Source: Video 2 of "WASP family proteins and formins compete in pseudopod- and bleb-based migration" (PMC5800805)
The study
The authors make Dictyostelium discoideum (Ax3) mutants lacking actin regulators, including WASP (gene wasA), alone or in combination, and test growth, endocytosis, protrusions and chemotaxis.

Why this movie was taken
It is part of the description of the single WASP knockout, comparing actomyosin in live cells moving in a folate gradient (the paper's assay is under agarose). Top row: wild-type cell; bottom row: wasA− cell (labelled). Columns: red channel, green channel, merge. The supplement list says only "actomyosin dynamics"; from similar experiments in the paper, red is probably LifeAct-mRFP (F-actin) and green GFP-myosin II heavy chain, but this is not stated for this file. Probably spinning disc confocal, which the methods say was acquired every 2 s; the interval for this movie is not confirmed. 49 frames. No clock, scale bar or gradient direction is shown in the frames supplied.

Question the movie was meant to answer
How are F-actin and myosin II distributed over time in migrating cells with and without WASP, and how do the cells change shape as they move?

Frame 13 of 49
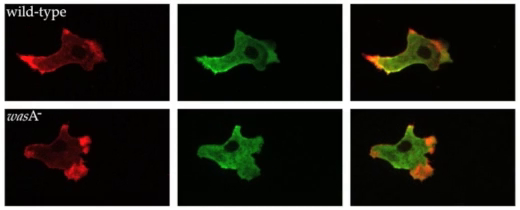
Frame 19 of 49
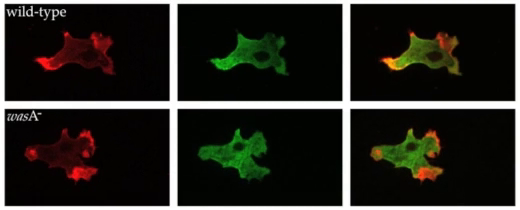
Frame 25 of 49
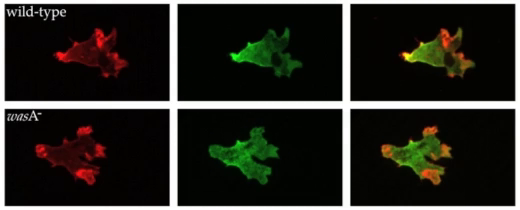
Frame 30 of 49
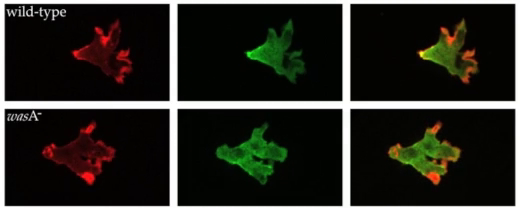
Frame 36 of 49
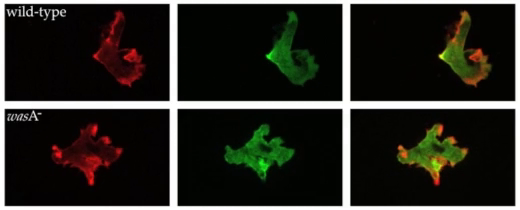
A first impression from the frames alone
An F-actin assembly arises inside the mutant rear, travels with it and never becomes myosin-rich. Seen: a small F-actin patch appears inside the rear outline around frames 12–13 rather than at its margin. It sharpens, breaks into spots and short arcs around frames 24–31, gathers into bright clusters by frames 38–44 and condenses into a knob by frames 47–49. It moves forward with the rear and shows no matching myosin enrichment. Known: in other work wasA− cells keep active Rac and F-actin in an enlarged rear (PMC6926487). Inference: the interior start, the later arcs and the long persistence fit a self-sustaining actin site, such as a stalled cup, a ventral actin structure or misplaced SCAR/Arp2/3 activity, better than collapsed membrane. The background does not say which. The marker identities are probable, not stated.

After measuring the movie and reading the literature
WASP-less cell grows actin clump in its tail
In the one amoeba filmed without the protein WASP, a spot of actin appears just inside the tail, grows into a clump in about ten seconds and rides along to the end of the movie without a clear build-up of the motor myosin; such rear actin is already known from a later paper and is shown, unremarked, in figures of this one.

First, what could not be tested: this movie has one mutant and one wild-type cell, with no marker for Rac, SCAR, Arp2/3 or membrane and no bleaching. What the patch is made of, whether it turns over and whether it sustains itself are therefore inferred from other cells.

A cell's rear is normally contractile: myosin II on the cortex pulls the tail in, while the machinery for branched actin stays at the front. The mutant here departs from that. For the first seven frames its tail has no actin patch. At frames 8-9 a dim spot appears just inside the rear edge. Within about 10 s it becomes a bright disc: the rear/body actin ratio rises from 1.13 at frame 9 to 2.78 at frame 15. At birth it is too close to the edge to call interior; by frames 16-18 its peak is 7-8 pixels deep. It breaks into spots and arcs, regathers and ends as a knob, present in 19 of 19 printed frames from 13 to 49.

Myosin is not enriched there: green at the patch peak is 0.83-1.10 of the cell median in 9 of 9 frames, while other places in those frames reach 1.52-2.48. Two results temper this. In late frames patch green is up to 1.57 times the rest of the rear tip, so mild overlap cannot be excluded, and the wild-type rear also holds lasting actin, with as many pixels off the margin. The wild-type actin, however, overlaps myosin more strongly.

The best account is front-type actin assembly in the wrong place. At onset the tail outline stands still, which argues against crumpled membrane then, though not for the late knob. The one WASP-null cell in Fig. 4E has rear actin arcs carrying Arp2/3, and the wild-type and scar- cells beside it do not. PMC6926487, the nearest paper, reports SCAR/WAVE, active Rac and persistent actin structures in this mutant's rear, with active Rac there in 88% of frames (11 cells) against 9% (12 cells). A cup or ventral wave remains a possible form.

So the observation is real, and the kind of explanation agrees with published work, but it is known. Fig. S2F even prints what looks like this cell, commenting only on myosin. Left as new is the birth of one structure from a bare rear, in one cell, and a hint that the tail stalls in both growth episodes. That hint fails a circular-shift test (p=0.09) and has the same sign in wild-type. None of five other movies shows actin in this single mutant, so nothing could be repeated. Figs 3, 5 and 7 were not opened.

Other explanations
1. Collapsed or folded tail membrane and cortex, about 7%. For: the late knob could concentrate old cortex; no membrane marker. Against: at onset the outline is stationary and core red doubles while core green is 92 to 96. Cytosolic green does not report folded membrane, so this is not excluded for late frames.
2. Stalled macropinocytic cup or ventral actin wave, about 20% as a sub-type of the main explanation, not exclusive: such patches use active Rac and SCAR (abstract). For: interior position, arcs. Undecided: no z-stack, no PIP3 marker.
3. Actin on stalled clathrin pits, about 4%. Against: many wasA- pits fail to recruit Arp2/3 and persist (Fig. 2E).
4. Swept-back front pseudopod, about 3%. Against: it appears in a bare rear at frames 8-13.
5. Focus, display or bleaching artefact, about 1%. Against: green stays flat while red doubles; no splice in frame differences.

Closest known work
PMC6926487 (opened) is nearest: same lab and mutant, persistent F-actin structures in the enlarged wasA- rear with active Rac and SCAR/WAVE, said to slow and depolarize cells. Same: location, persistence, wild-type contrast, mechanism. Left as new: only the birth of one structure from a bare rear and its myosin level, in 1 cell; I did not find these in the passages read, and did not view its figures or videos.
PMC5800805 (source, opened): stills in S2F and 4E, unremarked.
PMC5154761 (abstract only): Dictyostelium cups and basal waves use PIP3, active Ras and Rac with a SCAR ring; not the wasA- rear.
PMC4598863 (abstract only): formin A cortical sheath at the rear; not an interior patch.

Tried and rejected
Splicing and saturation: no splice, patch saturation at most 12%. Collapse at onset: outline stationary; late frames not settled. Myosin detection failure: rejected, 1.52-2.48-fold sites in the same frames. 'Interior pixels' as a mutant-specific measure: failed, wild-type reaches the same count. Patch as brake: not significant, same sign in wild-type. Wild-type segmentation at frame 49 in a check failed (panel edge included) and was not used. V7 as a SCAR-dependence test: not clean, the triple mutant blebs and has strong cortical rear actin with myosin.

